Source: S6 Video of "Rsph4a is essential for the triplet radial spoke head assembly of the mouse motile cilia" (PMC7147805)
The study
The authors use Rsph4a knockout mice to ask what this radial spoke head-related gene, mutated in some human patients with primary ciliary dyskinesia, does in motile cilia of the trachea, brain ependyma and oviduct. They combine high-speed imaging of ciliary motion with cryoelectron tomography and immunofluorescence.

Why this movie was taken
It is one of the recordings comparing ciliary motion between wild-type and knockout tissue. It shows oviduct tissue from an Rsph4a knockout mouse, dissected at postnatal day 21 into culture medium and viewed under a cover glass. It is a single greyscale panel in transmitted halogen light, with no fluorescent marker, through a 100× oil-immersion objective. Oviduct cilia were captured at 200 frames per second; the caption gives the movie speed as 10 frames per second. If no frames were skipped, frames are 5 ms apart (about 0.5 s in total), but this is not stated. Camera pixels were 0.082 µm, so the field is about 12.5 by 10.7 µm if not rescaled. No clock, scale bar or labels are visible.

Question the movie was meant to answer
How do oviduct cilia move, if at all, in a mouse lacking Rsph4a?

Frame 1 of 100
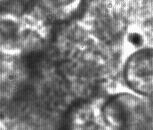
The tissue is the lining of a mouse oviduct, where multiciliated cells sit among secretory cells. Each multiciliated cell carries many motile cilia that normally sweep fluid, and later the egg, toward the uterus. Inside each cilium, nine doublet microtubules surround a central pair. Dynein arms slide neighbouring doublets past each other, and radial spokes reach inward from the doublets so that their heads can contact the central pair. That contact is thought to coordinate which dyneins pull when, keeping the beat planar, with an effective and a recovery stroke. Rsph4a encodes a spoke-head component, so this knockout asks what the dyneins do when that link is disturbed. In other organisms, spoke or central-pair defects can give paralysis, stiff beating or rotation.

Here the living epithelium shows only refractive contrast. Smooth-edged round profiles a few micrometres across are probably apical bulges of cells or blebs, and a compact dense body about 1 µm wide lies in the clear gap beside one of them. Short streaks and mottling on the neighbouring surface could be cilia seen obliquely or end-on, but no single shaft can be traced with confidence. One still cannot separate beating from immobile cilia; the following frames must show that.

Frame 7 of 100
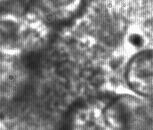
The mutant cilia appear to be motile: dyneins are probably still bending axonemes that lack Rsph4a, so losing this protein has not left the whole patch paralysed. Over about 30 ms, if no frames were skipped, the central ciliated surface changes continuously. Bright and dark streaks shift, fuse and separate between successive frames, while the cell borders on the far side stay almost fixed, which argues against whole-tissue drift.

The main event is a push. A dark clump about 1 µm wide, probably several bent cilia lying together, appears between the patch and the neighbouring bulge and advances toward it. The bulge and the smaller one below it both move away from the patch by about 0.15 µm, as expected if cilia or the fluid they stir are loading them. The dense body shifts only about 0.1 µm, toward the bulge.

No individual shaft can be followed through a cycle, so this interval does not distinguish a planar sweep from rotation, or show whether the motion drives directed flow.

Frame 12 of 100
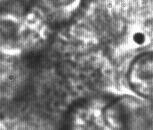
The Rsph4a-deficient cilia probably finish pushing on the neighbouring bulge and sweep along its upper flank, so the dyneins seem able to bend many axonemes far enough to load nearby structures. Over about 25 ms, if no frames were skipped, the dark clump slides about 0.9 µm along that flank toward the dense body, and a grey, faintly streaked band replaces the bright wedge there.

The bulge moves outward by about 0.17 µm and reaches its furthest point by the end. The dense body moves nearly 0.3 µm, but away from the bulge as well as from the patch, so the two separate. Cilia or fluid entering between them would explain this; tissue drift would not. The lower bulge has already stopped moving outward. The dense body also becomes rounder and sharper, so it may have turned or changed focal depth.

In the patch itself, a bright streak about 3 µm long forms within 5–10 ms and then fragments, perhaps as aligned cilia pass through focus. A sideways slide along the flank would suit rotation, but this one phase cannot exclude a slanted planar stroke.

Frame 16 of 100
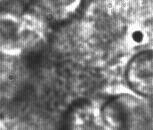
The mutant cilia have probably let go of both bulges while still pressing on the dense body. Over about 20 ms, if no frames were skipped, the main bulge recoils toward the patch by about 0.17 µm and the lower one by a similar amount, as expected of elastic structures whose load is released. The dense body does not settle back with them: it moves another 0.15 µm or so away from the main bulge. Its load therefore arrives later than the bulges' load, as expected if bent cilia reach it after sliding along the upper flank, where dark material still lies. The grey band along that flank breaks into bright and dark oblique streaks, so cilia there are probably reorienting.

A thin dark line nearly 3 µm long sharpens midway, running from the patch toward the dense body, and then blurs. It could be a cilium or several aligned cilia lying briefly in focus, but its base and tip are not visible.

Ordered, delayed loading of neighbours supports active bending without Rsph4a. It fits a looped path, but cilia beating in a plane at different phases could also produce it.

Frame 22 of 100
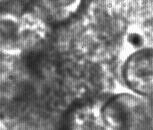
The mutant cilia are probably leaving the bulge's upper flank and swinging back into the patch. The grey, streaked band on that flank clears over about 30 ms, if no frames were skipped, leaving an open bright gap, and the dark material there draws back toward the patch.

The main bulge recoils a further 0.16 µm and stops by about frame 20. The dense body holds its place for about 10 ms and then moves roughly 0.35 µm toward the main bulge and the patch, as expected once cilia let go of it. It also becomes lopsided and blurred on one side, so it has probably tilted or moved in depth. The lower bulge reaches its innermost point first, near frame 18, and has already begun to move outward as texture enters the gap beside it.

Within the patch, an oblique bright streak gives way to one slanting the other way. Bending axonemes could reorient like this, but separate cilia crossing focus could too. Dark material has now moved in front of the bulge, along its upper flank and back toward the patch. That order suits a closed loop, although no single tip has been followed.

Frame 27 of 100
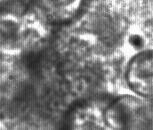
The mutant cilia have probably begun another outward push. Over about 25 ms, if no frames were skipped, the main bulge moves away from the patch by about 0.2 µm, mostly in the last 15 ms. The lower bulge moves outward by about 0.16 µm and reaches its furthest point by the end, ahead of the main bulge. The dense body shifts only about 0.15 µm and stays close to the main bulge. Two bulges pushed in the same interval suggest that many cilia, or the fluid they stir, are acting on this side.

A dark clump about 1 µm wide, perhaps a bundle of bent cilia, gathers between the patch and the main bulge and advances about 0.8 µm toward it, while the upper gap stays open. This is the arrangement seen at frame 7, about 20 frames earlier, which hints at a rhythm near 10 Hz but needs more cycles.

Within the patch, a bright streak grows to over 1 µm and turns from oblique toward crosswise, as expected if neighbouring cilia reorient together. Turning streaks would fit rotation, though cilia sweeping at different phases could produce them too.

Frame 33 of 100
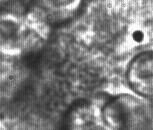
The mutant cilia have probably swept from the face of the main bulge to its upper flank, pushing between the bulge and the dense body. The main bulge reaches its furthest outward point near frame 30, roughly 19 frames after its previous one, and has started to recoil by the end. Over about 30 ms, if no frames were skipped, the dark clump slides nearly 0.8 µm along the upper flank and grey texture refills the gap. The dense body moves about 0.45 µm away from the bulge and becomes round and sharp again, as if tilted or lifted into focus. The lower bulge falls back by about 0.16 µm throughout, so its load is released first.

The order is therefore lower bulge, main bulge, dense body, and two outward peaks about 95 ms apart suggest a rhythm near 10 Hz. Dyneins lacking the normal spoke-head link seem able to sustain repetitive bending. The clump has now taken the same curved route twice, first toward the bulge and then sideways along its flank. This fits rotation better than a straight back-and-forth beat, though no cilium tip can be followed.

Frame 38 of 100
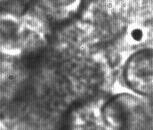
The mutant cilia have probably released the main bulge but are still holding the dense body away from it. Over about 25 ms, if no frames were skipped, the main bulge recoils toward the patch by about 0.22 µm. The dense body moves the other way, another 0.13 µm or so from the bulge, and reaches its furthest point near frame 37, about 20 frames after its previous one. The lower bulge has reached its innermost point and barely changes. Bright gaps open along the main bulge's patch-facing flank, so cilia there are probably pulling away or turning out of focus.

A dark oblique streak about 3 µm long, running from the patch toward the dense body, sharpens over the last 10–15 ms. It recalls the line seen before frame 16 but looks broader than one cilium, so it is more likely several aligned cilia than a single shaft.

A second matching interval supports a rhythm near 10 Hz. The dense body is again loaded after the bulge. Without Rsph4a the dyneins still support repeated bending in an ordered sequence, but no tip can be traced.

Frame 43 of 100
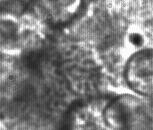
The mutant cilia have probably left the main bulge's upper flank and swung back into the patch. Over about 25 ms, if no frames were skipped, the upper gap clears and the dense body moves about 0.4 µm toward the main bulge, mostly in the middle 10 ms. It turns lopsided and blurred, so it has probably tilted or changed depth. The lower bulge moves outward by nearly 0.15 µm as texture narrows the gap beside it, while the main bulge has only just turned outward, by about 0.06 µm. The lower bulge thus again leads.

The broad dark streak fades, and an oblique bright streak over 3 µm long forms along the patch edge toward the lower flank, perhaps as aligned cilia reorient together.

This repeats the release seen by frame 22, about 20 frames earlier, so Rsph4a-deficient axonemes seem to repeat an ordered cycle near 10 Hz. Neighbours are loaded in the same order each time: lower bulge, main bulge, dense body. That suggests a looped path, as in rotation, but separate groups of cilia beating at different phases could produce the same order.

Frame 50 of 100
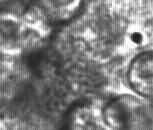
The mutant cilia are probably pushing outward again, opening a third pass through the cycle. Over about 35 ms, if no frames were skipped, the main bulge moves roughly 0.2 µm away from the patch. Most of that comes within about 20 ms in the middle and then levels off, so the push is brief rather than steady. A dark clump about 1 µm wide again gathers between patch and bulge, advances toward the bulge and turns toward its upper flank, probably a bundle of bent cilia.

The lower bulge peaks early, near frame 45, and falls back about 0.1 µm while the main bulge is still moving out, so the two are clearly out of step. The dense body comes closest to the main bulge near frame 46, then moves about 0.2 µm away and becomes round and sharp as grey material starts to enter the gap under it.

The oblique bright streak breaks up and a curved, more crosswise one replaces it, beside fine parallel lines that could be aligned cilia. Main-bulge peaks at 11, 30 and 49 are 19 frames apart, so the rhythm is slightly above 10 Hz. Rotation fits the clump's curved route.

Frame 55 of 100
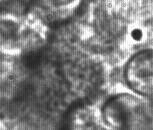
The mutant cilia have probably passed their outward push on the main bulge and are sweeping beneath the dense body. Over about 25 ms, if no frames were skipped, the main bulge returns toward the patch by roughly 0.2 µm, while the lower bulge, already mostly recoiled, adds less than 0.1 µm. The dense body instead moves steadily about 0.27 µm away from the main bulge, staying round and sharp, as grey material enters the gap below it. Bulge and dense body move in opposite directions at the same time, which tissue drift cannot explain.

The fine parallel lines in the patch give way to mottling, and a bright cleft opens along its edge facing the bulge. The cilia there have probably tilted out of the focal plane, so that more are seen obliquely or end-on.

The dense body nears its furthest point about 19 frames after the one near frame 37, supporting a rhythm just above 10 Hz. The bulge recoils about as far as before, so the Rsph4a-deficient cilia deliver a similar push each cycle. Tilting out of plane after a sideways sweep fits rotation, but also a tilted planar beat.

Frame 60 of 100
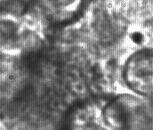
The mutant cilia are probably withdrawing from the main bulge's upper flank and swinging back into the patch. Little shifts for about 10 ms, if no frames were skipped. Then the grey material under the dense body thins to a bright gap, and the dense body moves back about 0.27 µm toward the main bulge, turning lopsided and blurred, as expected if the cilia holding it away let go. The main bulge shifts less than 0.1 µm toward the patch, having mostly recoiled already, while the lower bulge has begun moving outward by about 0.1 µm.

A dark clump nearly 1 µm wide condenses between patch and bulge, probably bent cilia bunching, and texture encroaches on the lower gap. Within the upper part of the patch, a bright opening fills in, so cilia may be returning there.

The release comes about 19–20 frames after the one near frame 41, so it is on time, although the long oblique streak seen then is missing. Rsph4a-deficient axonemes therefore repeat the cycle near 10 Hz with some variation in which cilia come into focus. Rotation remains plausible but unproven.

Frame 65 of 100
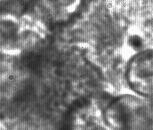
The mutant cilia have probably finished releasing the dense body and begun another outward push on the bulges. Over about 25 ms, if no frames were skipped, the dense body moves about 0.4 µm toward the main bulge, almost all in the first 15 ms, and stays blurred and lopsided as the upper gap opens wide. The main bulge moves steadily outward by about 0.16 µm, overlapping with that release. The lower bulge shifts only 0.03–0.08 µm and reaches its furthest point near frame 63, well before the main bulge.

The dark clump breaks up. In the last 10 ms, a dark oblique line about 2 µm long sharpens beside a bright streak, probably aligned cilia seen side-on, so a streak like the earlier oblique one has appeared, only later in the cycle. Fine lines also spread over the far cell border, perhaps cilia on their return swing.

This resembles the phase at frames 26 and 45, again about 19–20 frames apart. Sustained, ordered dynein-driven cycling near 10 Hz without Rsph4a is now better supported, but no tip can be followed to prove rotation.

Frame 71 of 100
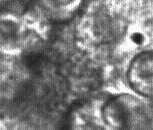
The mutant cilia have probably completed this outward push on the main bulge and begun loading the dense body along its upper flank. If no frames were skipped, the main bulge moves outward by only a further 0.1 µm, peaks near frame 69 and then starts to turn. The lower bulge falls back by about 0.14 µm throughout, so it is already unloading while the main bulge is still being pushed. The dense body moves about 0.35 µm away from the main bulge, turning round and sharp. Grey texture spreads along the main bulge's upper flank as the lower gap brightens, as expected if cilia sweep around rather than simply retreat.

The long oblique line fades within about 15 ms, and a bright cleft opens at the patch edge over the last 10 ms, so the aligned cilia there have probably tilted or separated.

This resembles frame 50, about 20 frames earlier. Without Rsph4a, the dyneins still drive ordered cycling near 10 Hz. The lower bulge now leads the main one by about 30 ms, against little more than 10 ms in the first cycle, so the cilia loading them are probably not locked together.

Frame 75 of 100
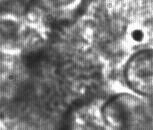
The mutant cilia have probably passed the peak of their push on the main bulge, which recoils while cilia sweeping along its upper flank keep pressing on the dense body. If no frames were skipped, the bulge moves about 0.2 µm toward the patch within 20 ms. The dense body instead moves steadily about 0.25 µm away from it, becoming rounder as grey material enters the gap beneath. The two separate, so tissue drift cannot explain this; a local push on the dense body plus elastic recoil of the bulge could.

The lower bulge barely moves, having already settled. The bright cleft at the patch edge lengthens, and short crosswise lines emerge beside it, perhaps cilia realigning together.

This repeats frame 55 after about 20 frames, so dyneins in Rsph4a-deficient axonemes sustain cycling near 10 Hz. The crosswise lines, where mottling appeared then, show that details vary. Passage along the upper flank suits rotation, but no tip is traceable.

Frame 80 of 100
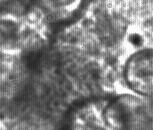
The mutant cilia have probably let go of the dense body and are leaving the main bulge's upper flank. If no frames were skipped, the dense body holds still for about 10 ms, then moves roughly 0.4 µm toward the bulge, mostly in the last 10 ms, turning lopsided and blurred. The grey strip between them fades before most of that movement. At this scale viscosity damps inertia almost at once, so the late movement needs a continuing force: elastic recoil, or fluid drawn in behind the departing cilia.

The main bulge barely moves, having already recoiled, but the lower bulge is pushed outward by about 0.14 µm, so the next cycle's load has reached it first. The crosswise lines dissolve into mottling and a dark clump, and beyond the patch's far side the dark cell border sharpens, so cilia there are probably changing angle or position.

This repeats frame 60 after 20 frames, including the initial hold. Without Rsph4a, the dyneins thus keep an ordered cycle near 10 Hz, but rotation remains unproven.

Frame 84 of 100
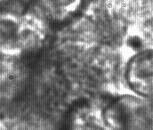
The mutant cilia have probably finished releasing the dense body and are already pushing on both bulges. If no frames were skipped, the dense body moves a further 0.24 µm toward the main bulge within 10 ms, then almost stops, and the upper gap widens to a clear triangle. The main bulge moves outward throughout, by about 0.14 µm. The lower bulge is already at its furthest outward point near frame 82 and starts to return. Grey, streaked material fills the space directly between patch and main bulge, as expected if bending cilia are pressing there.

The dark clump in the patch gives way to fine oblique lines, and a crosswise bright streak lengthens above them, probably cilia coming into alignment.

The order again runs lower bulge, main bulge, dense body, so Rsph4a-deficient axonemes are in another cycle near 10 Hz. Across the far cell border, a separate bright textured surface also repeats its pattern, but more slowly, about every 23 frames (near 9 Hz). It is probably another ciliated cell keeping its own rhythm. Rotation fits the central patch's sequence but remains unproven.

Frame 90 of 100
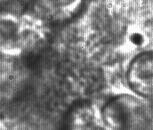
The mutant cilia have probably completed another outward push on the main bulge and are now loading the dense body along its upper flank. If no frames were skipped, the bulge moves outward by about 0.12 µm within roughly 20 ms and then begins to turn back. The dense body starts slowly, then moves away from it, reaching about 0.37 µm in total, mostly in the last 20 ms, and turns round and sharp. A grey band now separates the bulge's upper edge from the bright gap, as expected if cilia or displaced material are entering there.

In the patch, the crosswise streak breaks up, fine parallel oblique lines emerge, probably aligned cilia, and a bright cleft opens facing the bulge.

This resembles frame 71, 19 frames earlier, so Rsph4a-deficient axonemes sustain ordered cycling near 10 Hz. The lower bulge falls back by about 0.12 µm here, because its outward push came and went earlier: it peaked about 30 ms before the main bulge. The delayed dense-body movement still suits rotation, but tilted beats with different phases could explain it.

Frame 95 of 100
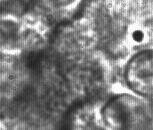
The mutant cilia have probably passed their peak push on the main bulge and are sweeping along its upper flank, still holding the dense body away. If no frames were skipped, the bulge recoils about 0.14 µm toward the patch, mostly in the first 15 ms, a slower and smaller return than in earlier cycles. The dense body moves about 0.27 µm the other way, mostly in the first 15 ms, and then nearly stops, round and sharp. The lower bulge barely shifts, because it is at its innermost point.

Midway, a dark curved band about 2 µm long takes shape between the patch and the upper flank and persists, probably a group of bent cilia lying together. A bright cleft lengthens behind it along the patch edge, as expected if cilia have moved away from there. Across the patch the dark cell border sharpens, so cilia may have uncovered it.

This is the phase seen at frames 55 and 75, back after another 20 frames. Without Rsph4a, dyneins thus sustain ordered cycling near 10 Hz. A sideways sweep fits rotation, but the band shows no traceable tip.

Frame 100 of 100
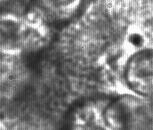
The mutant cilia have probably released the dense body and drawn back toward the patch, and the lower bulge is the first to be pushed again. If no frames were skipped, the dense body holds nearly still for 10 ms, then moves about 0.35 µm toward the main bulge, mostly in the last 10 ms, turning lopsided and blurred as the gap beneath it clears. The dark curved band moves off the upper flank and contracts into a compact clump in front of the main bulge, as if bent cilia had swung back and bunched. The main bulge barely moves, while the lower bulge shifts outward by about 0.1 µm, as it did at this phase before frames 43, 60 and 80.

The release repeats frames 60 and 80. Without Rsph4a, oviduct cilia here probably stay motile, with dyneins sustaining about five ordered cycles near 10 Hz. Dark material follows a similar curved route each cycle: toward the main bulge, along its upper flank toward the dense body, and back. Such a route favours rotation over a straight planar beat. No single tip is traceable, and directed transport is untested.

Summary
Multiciliated oviduct cells move fluid when dyneins slide neighbouring doublet microtubules in each cilium. Radial spoke heads touching the central pair are thought to coordinate which dyneins pull, keeping the beat planar. In this Rsph4a knockout tissue the central patch, probably a ciliated cell surface, stays active throughout, while the cell borders on its far side hold almost still. Neighbouring structures report the beat. Each cycle the lower bulge moves outward by 0.1–0.2 µm, the main bulge follows by 0.25–0.3 µm, and then a dense body beside it moves 0.3–0.7 µm away before returning.

The main bulge peaks near frames 11, 30, 49, 69 and 88, and the dense body is furthest away near frames 16, 37, 56, 76 and 95. If frames are 5 ms apart, the cycle lasts 96–99 ms, about 10.3 Hz, and the dense body lags the main bulge by 25–35 ms. Cilia or the fluid they stir probably deliver these pushes.

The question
Rsph4a-deficient oviduct cilia are probably motile and probably rotate. Cyclic displacement of neighbours, sometimes in opposite directions at once (frames 55, 75 and 95), rules out whole-tissue drift and paralysis of the whole patch. In each of about five cycles a dark clump, probably bent cilia, follows a curved route about 1.2 µm across: toward the main bulge, along its upper flank, and back. The fine texture between patch and bulge also circles anticlockwise in this view at the beat frequency. In the study's companion recordings, texture circles strongly in knockout trachea but shows little net circling in wild-type oviduct or in a second knockout oviduct. A later paper, citing the study, says knockout oviduct cilia show anticlockwise rotation or small-amplitude beating (PMC9257073). Patients with RSPH4A variants also show rotating airway cilia (PMC9257073).

No single tip can be followed, and the clump's return leg is often lost, so rotation is inferred from groups of cilia. Whether flow is directed is untested. The wild-type oviduct recording repeats more slowly, about every 44 frames, but one cell each cannot show that the mutant frequency is abnormal.

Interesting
1. The lower bulge leads the main one by about 12 ms in the first cycle but over 30 ms in the last, because it cycles faster (about 11 against 10.4 Hz). A separate surface across the far border repeats near 8.7 Hz. The cilia are therefore probably only loosely coupled, and the lower bulge may be loaded by a different group. I am confident of the drift, not its cause. Phase maps over longer recordings at different viscosities could test hydrodynamic coupling.

2. The dense body returns to a similar place every cycle, round and sharp when pushed away but lopsided and blurred on return. It may be tethered and tilting or changing depth, so its lack of net travel is weak evidence about flow. Focal stacks and free tracer beads would test both.

3. The dense body's swing grows from about 0.3 to over 0.6 µm during the movie while the main bulge's does not. The circling cilia may be reaching closer to it, or its tether may be loosening. This is tentative; tracking labelled cilia tips from above would separate these and settle the beat's shape.

